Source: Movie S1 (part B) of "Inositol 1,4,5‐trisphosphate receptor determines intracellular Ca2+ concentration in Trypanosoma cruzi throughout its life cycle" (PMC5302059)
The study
The authors make T. cruzi (Tulahuen strain), the parasite that causes Chagas disease, express a calcium indicator, and use it to measure intracellular calcium at different life cycle stages and to test the role of a calcium channel of the parasite's internal stores.

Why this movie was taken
It looks at parasites living inside host cells. Mouse 3T3-Swiss albino cells were infected with trypomastigotes expressing R-GECO1; the field contains cells heavily infected with amastigotes (the dividing intracellular form) and trypomastigotes. R-GECO1 (red, brighter when calcium rises) is made by the parasites, not the host cells, from a promoter active at all stages. Single panel, inverted fluorescence microscope; a separate bright-field movie (A) shows the same field. Frame interval, total duration and time after infection are not stated; no clock or scale bar is visible in the frames shown.

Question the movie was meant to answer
What is the calcium signal of the parasite stages inside host cells, and does it differ between them?

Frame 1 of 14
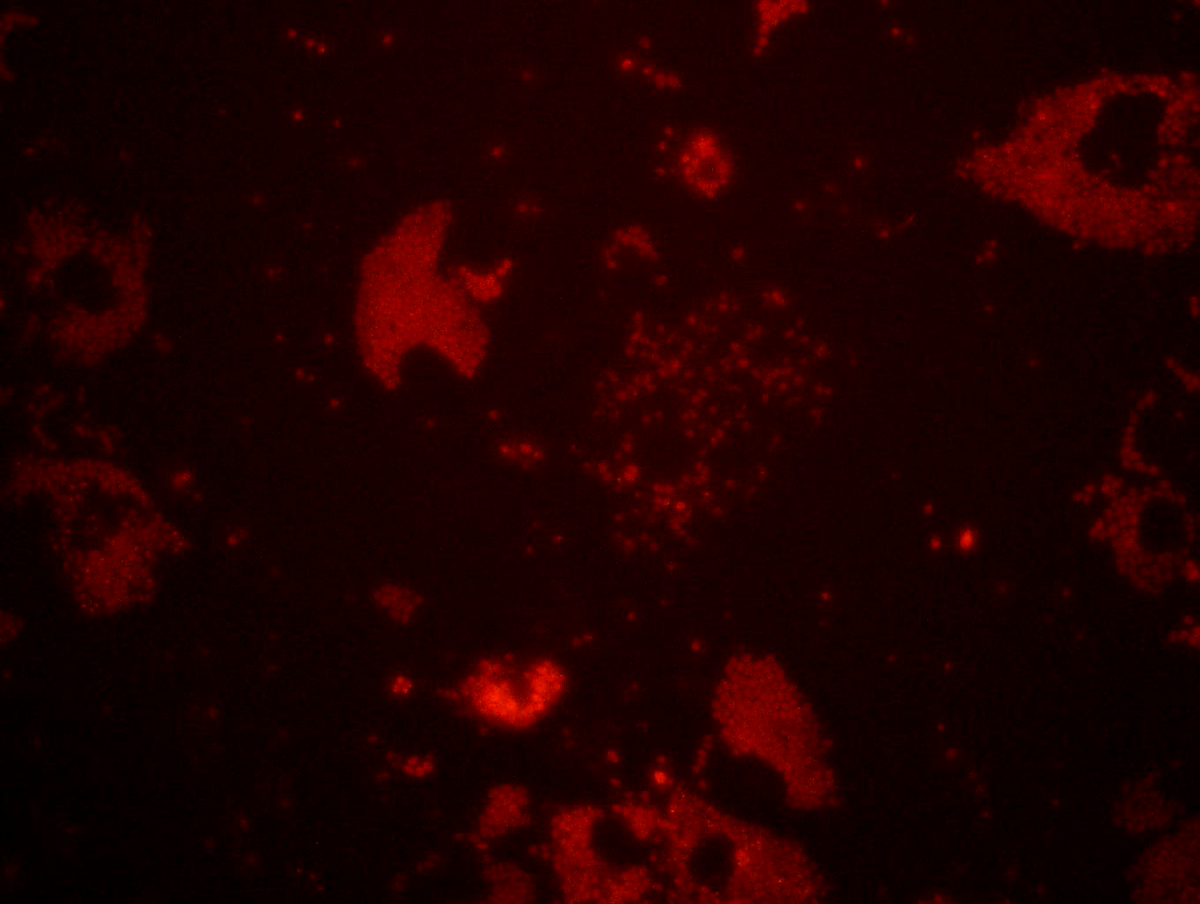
*Trypanosoma cruzi* amastigotes fill the cytoplasm of these mouse fibroblasts, and because only the parasites make R-GECO1, the host cells appear mainly as the outline their parasites give them. From other work, trypomastigotes enter a host cell in a vacuole, escape into the cytosol and become round amastigotes, which divide for several days, then turn back into slender, motile trypomastigotes that burst out. Parasite calcium is set by entry across the plasma membrane, release from internal stores and pumping back out, and the movie asks whether this balance differs between the stages.

Several host cells are packed with amastigotes in a fine cobblestone around smooth gaps; the companion bright-field movie shows host nuclei with nucleoli in these gaps. The central group looks loose, but bright field shows one intact host cell crammed with parasites, of which fewer than half give a separate R-GECO1 spot. Most parasites there are therefore dim, and the spots are the brighter minority, possibly amastigotes not yet converted.

Packed cells share a fairly even signal, consistent with steady resting calcium. The brightest cluster lies in a rounded-up, phase-bright host cell. R-GECO1 is read at one wavelength, so stacked parasites, higher expression or raised calcium in a failing cell could each explain it.

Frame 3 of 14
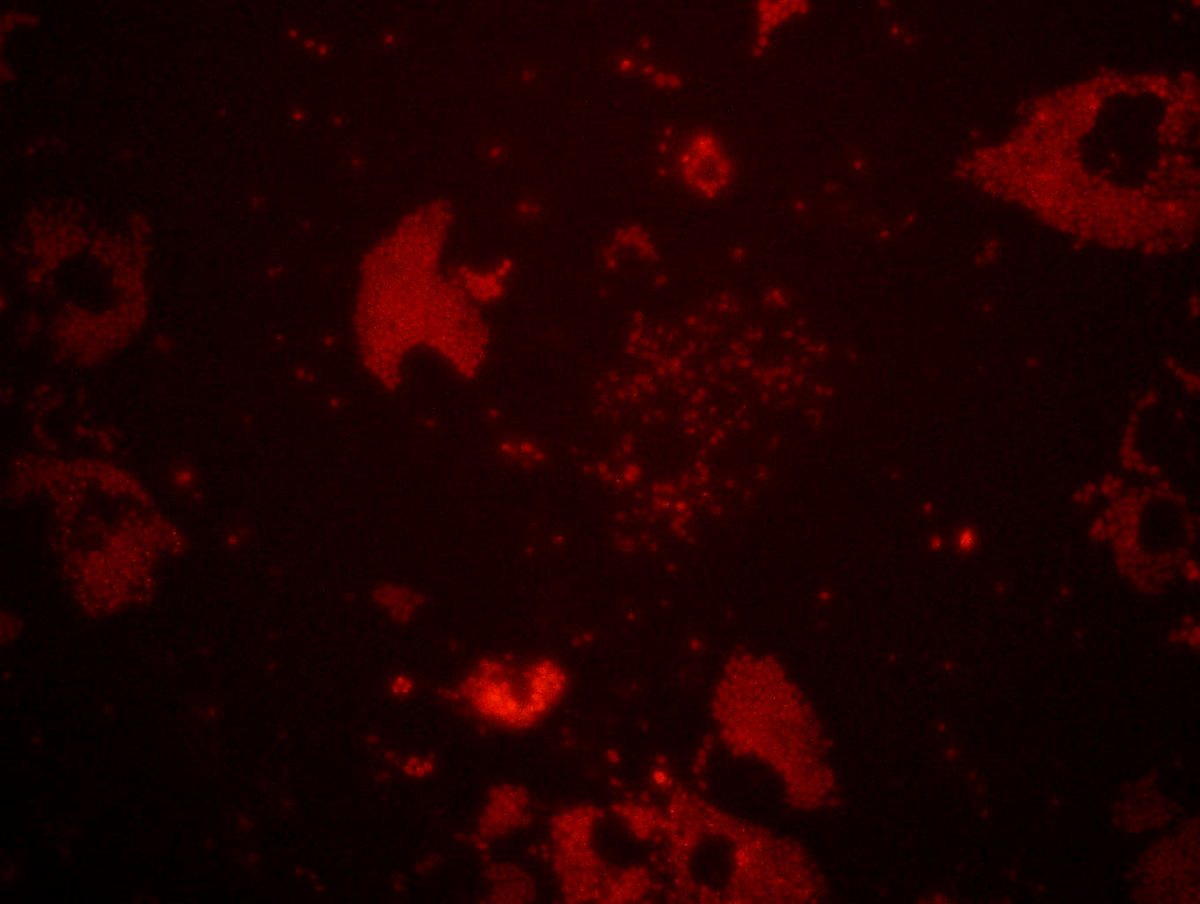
The packed amastigotes are holding their calcium steady over this interval. They keep an even R-GECO1 signal, and no flash or wave crosses any host cell, so influx and store release are probably balanced by pumping back out. The bright cluster in the rounded host cell also stays bright, which argues against my having caught it in a brief calcium spike. A sustained rise, stacked parasites or higher expression all remain possible.

The packed parasites keep their places, as expected of amastigotes, whose flagellum is short; in other work it beats without carrying the cell along (PMC10128032). In the central host cell the visible bodies are already shifting slightly against one another, most on the side away from the notched cell, while the group's outline holds. That cell is not breaking open.

Between the central group and the large infected cell toward the edge, a short streak joining two small bodies has dimmed, though not vanished. In bright field a thin, wavy filament beside these bodies bends from frame to frame without leaving. It is probably a slender parasite held at one end, and its R-GECO1 signal is close to background.

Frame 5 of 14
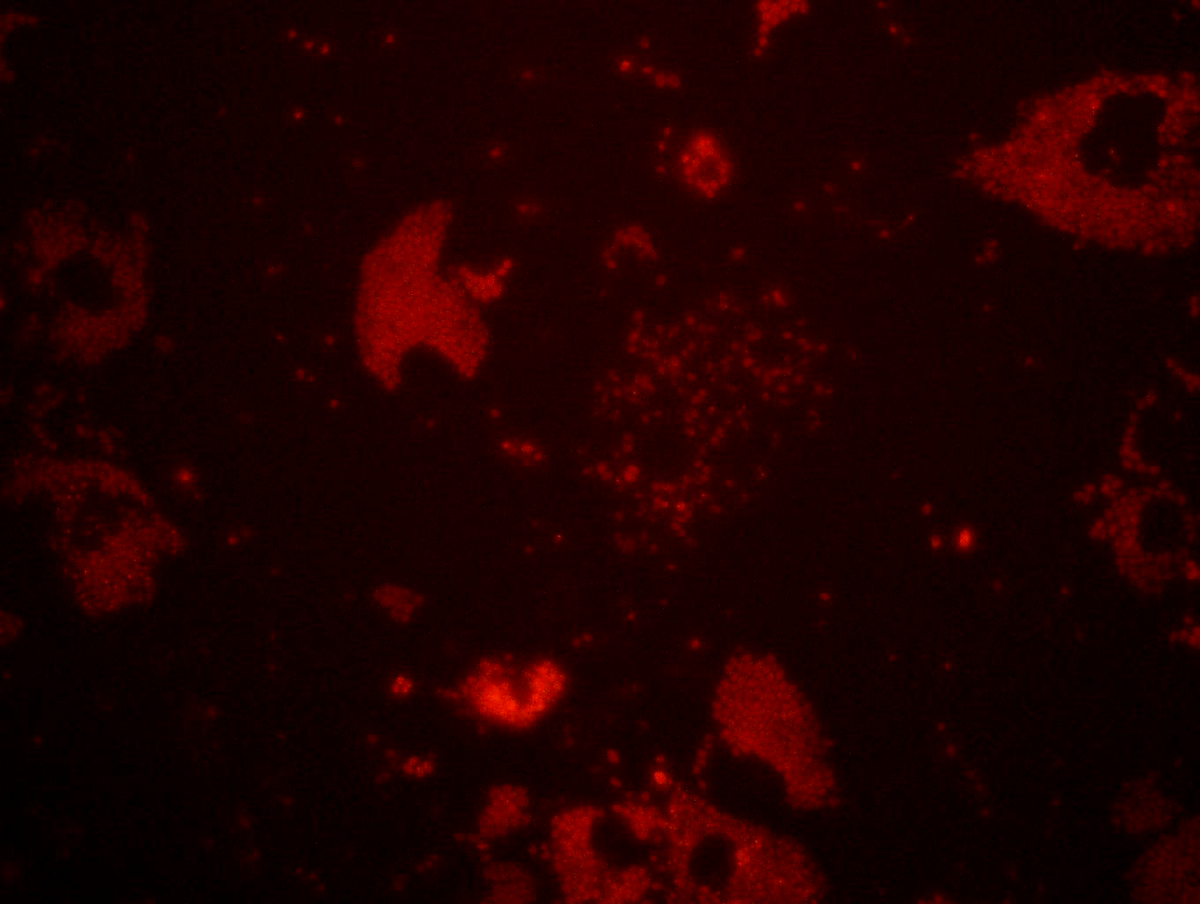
The parasites in the central host cell keep shifting against one another, while those in the tightly packed cells stay put. Most visible bodies move only a fraction of their width over two frames, and a few move far enough to open or close gaps between neighbours. The group's outline holds, so the movement is confined by an intact host cell. In other work, too, host membranes stay intact around intensely moving trypomastigotes until just before they escape (PMC8262949).

Bright field shows motion through the whole of this cell except its nucleus, and the published legend says trypomastigotes move intensely inside the host cell. The visible R-GECO1 bodies are probably brighter parasites being jostled by dimmer trypomastigotes around them, though some may be moving themselves.

The group is weaker overall than the packed cells and does not flash as the bodies move. Since the cell is crowded, thin packing is not a good reason for the low signal; lower calcium or less indicator per parasite fits better.

The streak near the large infected cell is still there at much the same low level, so no trypomastigote has swum away. The bright cluster is unchanged.

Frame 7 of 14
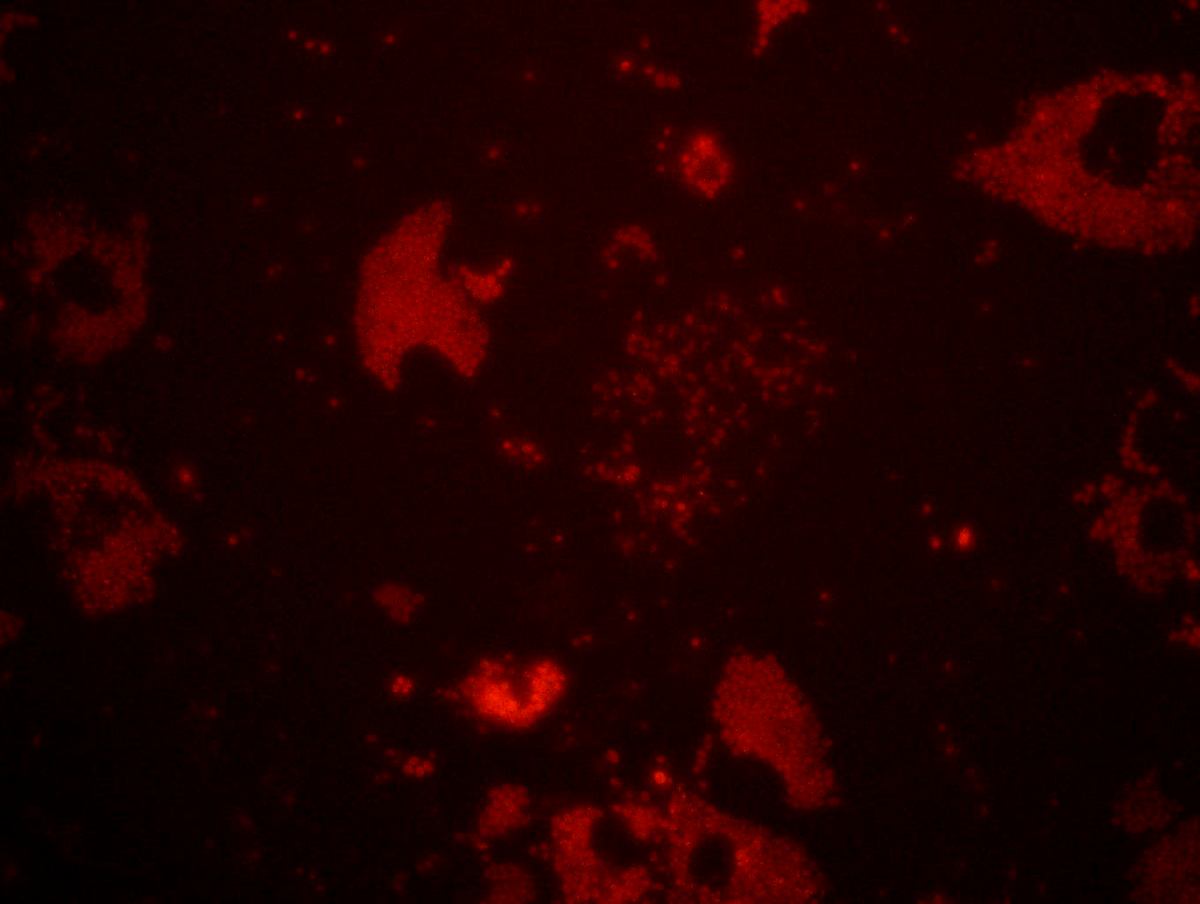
The central host cell's parasites keep jostling without going anywhere, and calcium stays level in every infected cell. Most visible bodies shift by less than their own width, in no shared direction, and none spreads past the group's edge. The oval gap in its lower half stays open while its neighbours move, because the host nucleus, visible with its nucleoli in bright field, excludes them. The host cell is still intact.

Motion this small suggests that the visible bodies are being nudged rather than swimming freely. In a cell full of motile trypomastigotes, round amastigotes that have not yet converted would be pushed about in this way; replicating amastigotes and trypomastigotes can share one host cell in other work (PMC7112235). Short flagella on the bodies themselves could add to it.

The moving bodies do not flash, so this motion comes without a detectable R-GECO1 rise, although brief spikes between frames would be missed. The streak near the large infected cell flickers near background without moving away, as a slender parasite bending in place would.

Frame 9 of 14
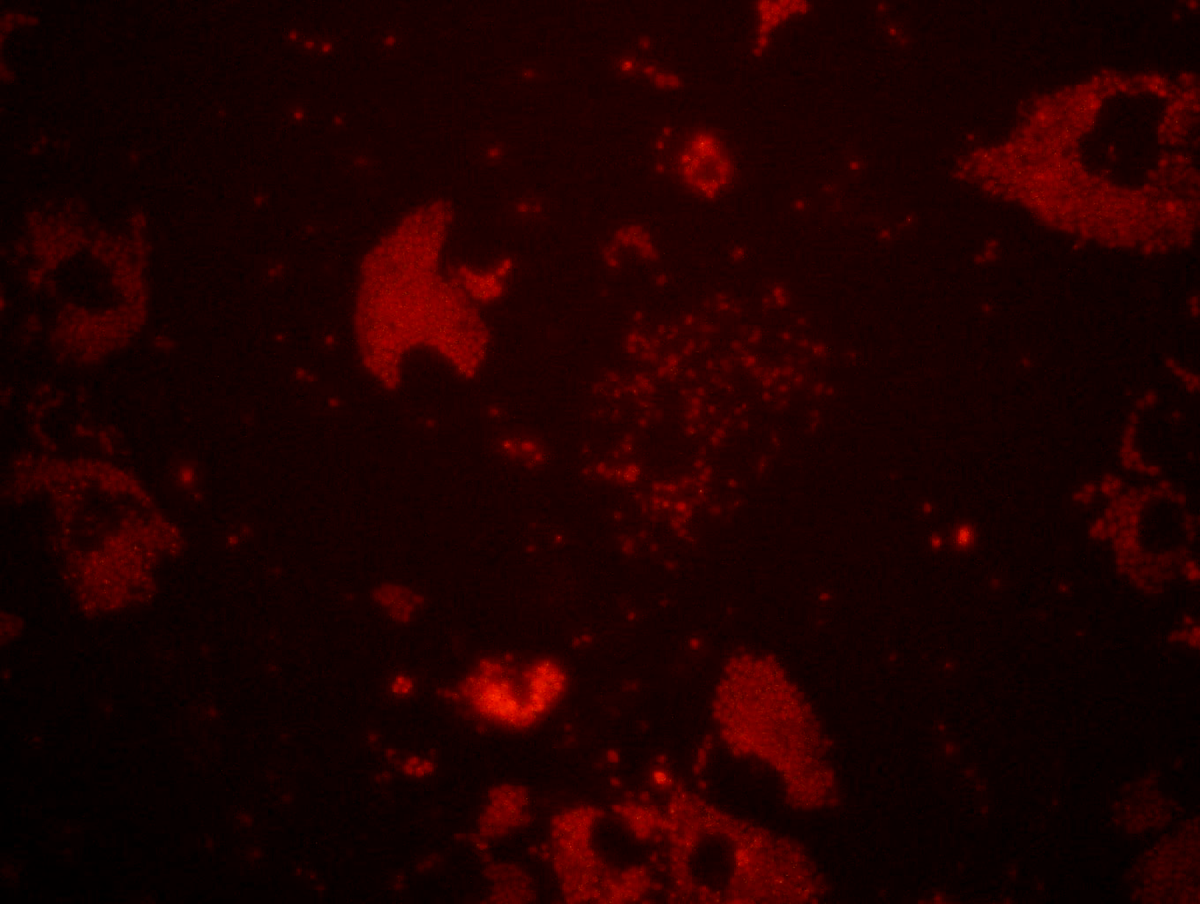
The parasites are still holding calcium level, and movement remains strongest in the central host cell. Within its fluorescent group the motion is uneven: bodies on the side away from the notched, tightly packed host cell keep shifting, while the denser clump beside the nucleus barely rearranges. If the whole host cell were drifting, the bodies should move together, so separate local forces are acting. Bright field shows parasites moving around the clump as well, so its bright members seem to sit still among dimmer, motile neighbours.

At the group's edge, away from the notched cell, one faint body has become about twice as long as it is wide. That is the best candidate here for a slender, trypomastigote-like parasite, though two round bodies in line could look the same.

The mobile bodies show no repeated flashes as they shift. The tapering tip of this host cell, full of moving parasites in bright field, stays close to background in R-GECO1, which fits low calcium in the motile stage; a lower indicator content would also do it. The packed amastigotes and the bright cluster are unchanged.

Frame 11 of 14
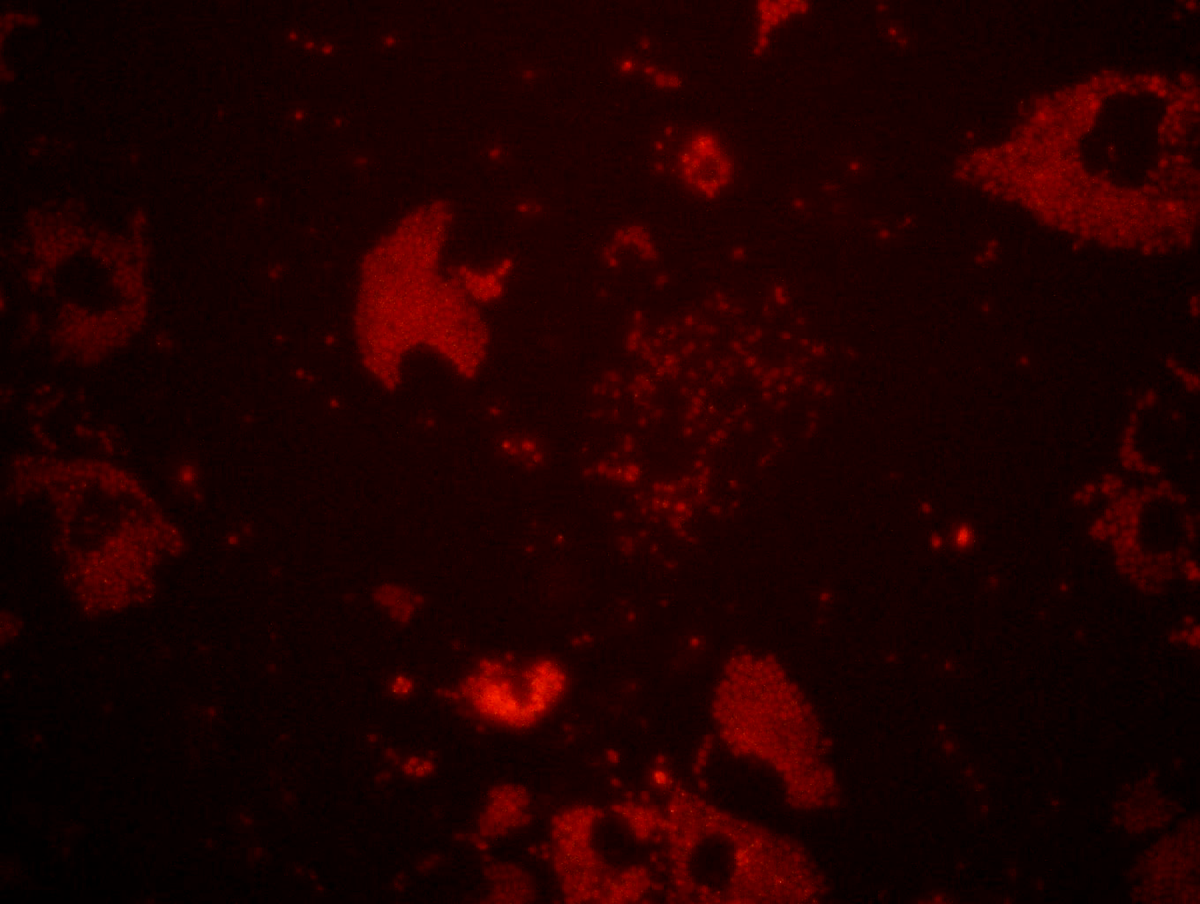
The visible parasites in the central host cell keep rearranging while calcium stays level, and room to move does not set them apart. The small arc of parasites just above the group lies in a flat, uncrowded cell, yet it holds its positions, as does the notched cell's cobblestone. The moving cell, by contrast, is crowded in bright field. What distinguishes it is probably its content: many motile trypomastigotes, which stir the brighter bodies among them.

At the group's edge, away from the notched cell, the faint elongated body is still longer than its neighbours and has turned. A slender parasite bending in place would do this, but two touching round bodies rolling past each other would look similar.

The mobile bodies show no R-GECO1 flash as they change places, and the bright cluster stays bright. Any calcium difference between the stages is therefore a steady one here, not visible spiking. The low light from this cell is hard to blame on thin packing, but indicator amount per parasite remains unknown.

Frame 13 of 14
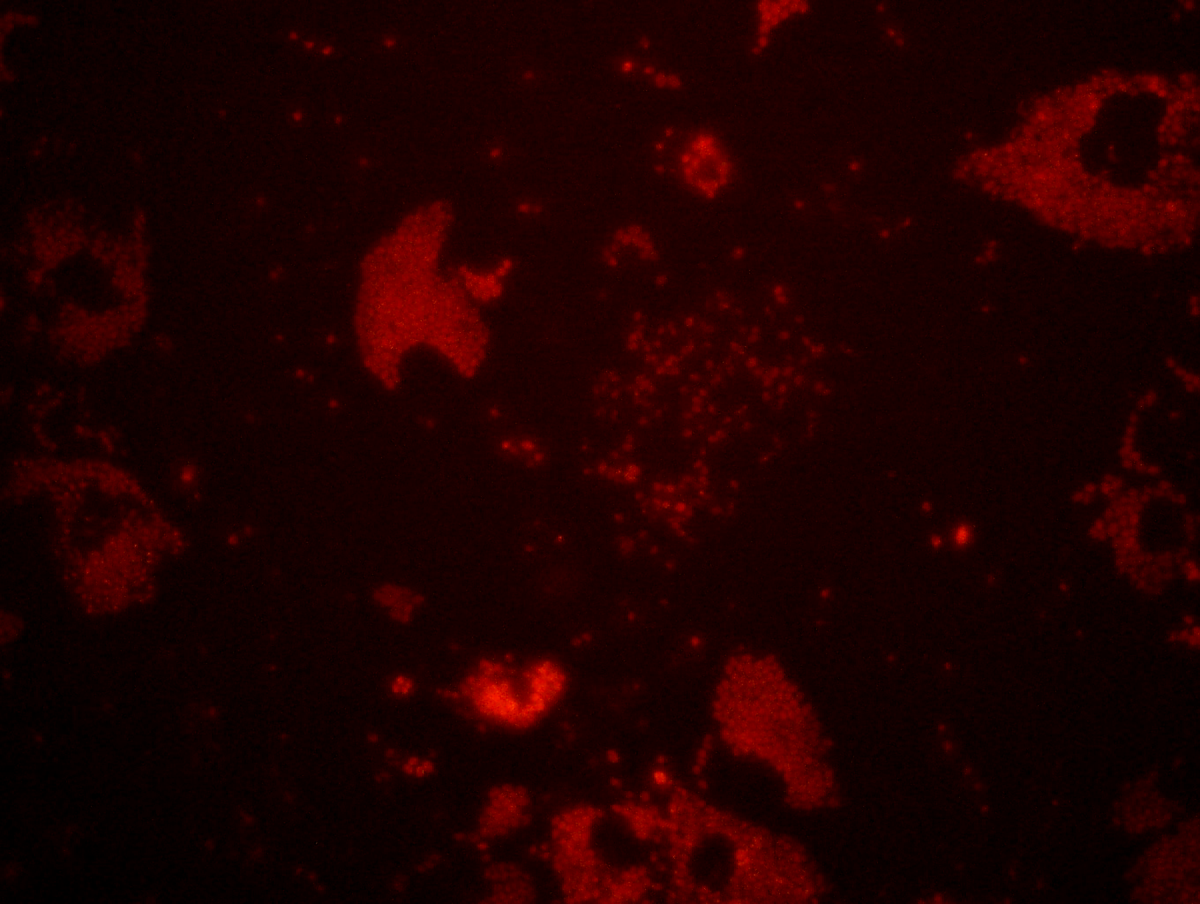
The parasites are still in the same state: calcium stays level in every infected cell, and the central group goes on jostling within its old outline. Over the frames so far, neither the packed amastigotes nor the moving bodies show a clear R-GECO1 flash, as expected if calcium entry and removal are in balance. Slow oscillations or very brief spikes could still escape this sampling.

The faint elongated body at the group's edge now looks shorter. A slender parasite tilting out of the focal plane or bending would shorten in this way, as would two round bodies changing position, so its shape alone does not settle its stage.

Bright field gives the stronger evidence: nearly the whole cytoplasm of this host cell is in motion, while neighbouring cobblestones are still. The cell is thus late in the cycle, with trypomastigotes formed but not released, and most of those motile parasites contribute little R-GECO1 light. The discrete bodies, about as bright as single parasites in some of the paler infected cells, are probably amastigotes left among them.

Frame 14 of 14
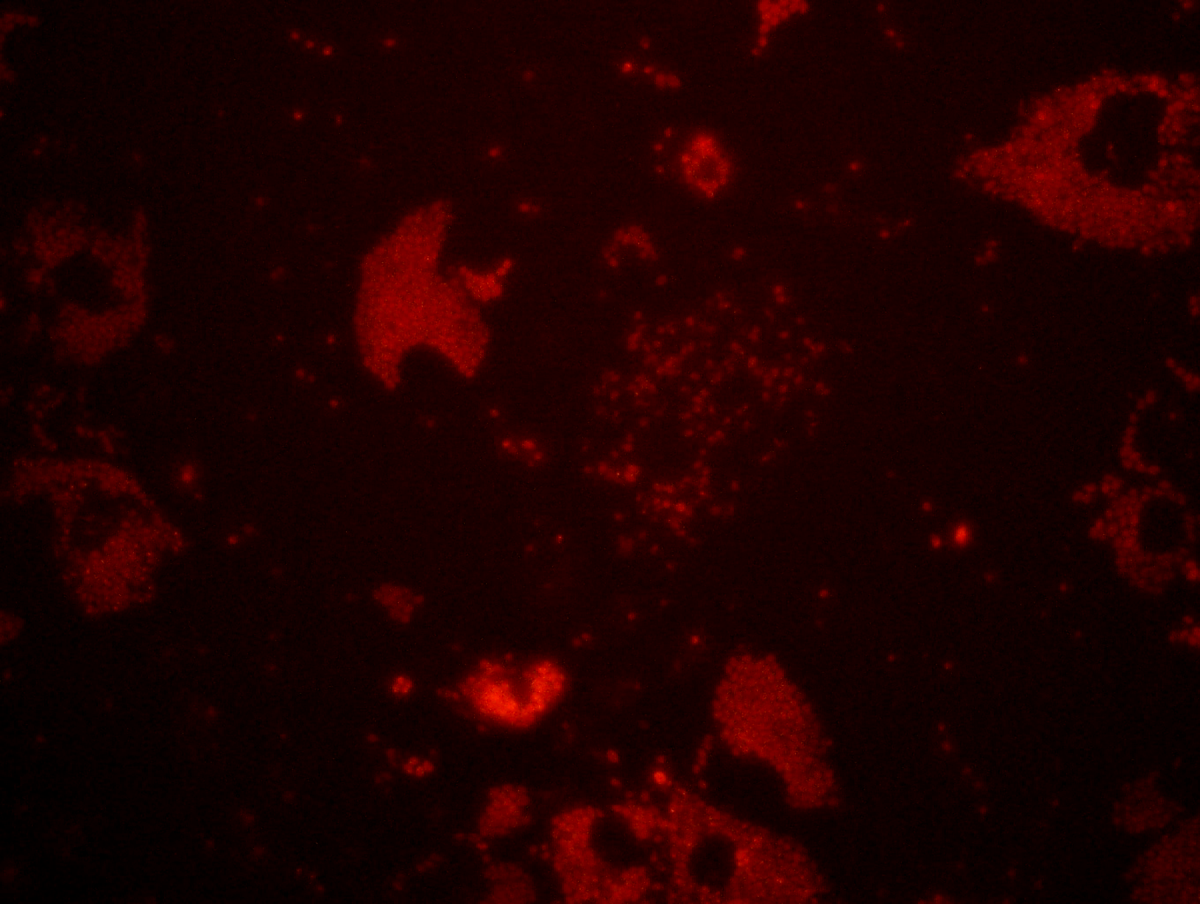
The infected cells end as they began: the packed parasites hold their calcium steady, and the central host cell remains the main site of movement. In this last single interval its visible bodies shift only slightly. From the first frame to the last, the most mobile have moved about a body width, the group's outline has held and no moving body has flashed. Some parasites along the margin of an infected cell at the side of the field have also changed places, so motion is not exclusive to the central cell. The packed amastigotes keep their cobblestone and even R-GECO1 signal, and the bright cluster remains bright.

The movie therefore supports a stable signal in amastigotes at this sampling. Set beside bright field, it also shows that the cell full of motile parasites is dim as a whole, and that its tapering tip, crowded with them, is close to background. That fits lower calcium once amastigotes become trypomastigotes. One-wavelength light also depends on indicator amount and on how much cytoplasm each slender parasite has; calibrating single parasites at zero and saturating calcium would separate these.

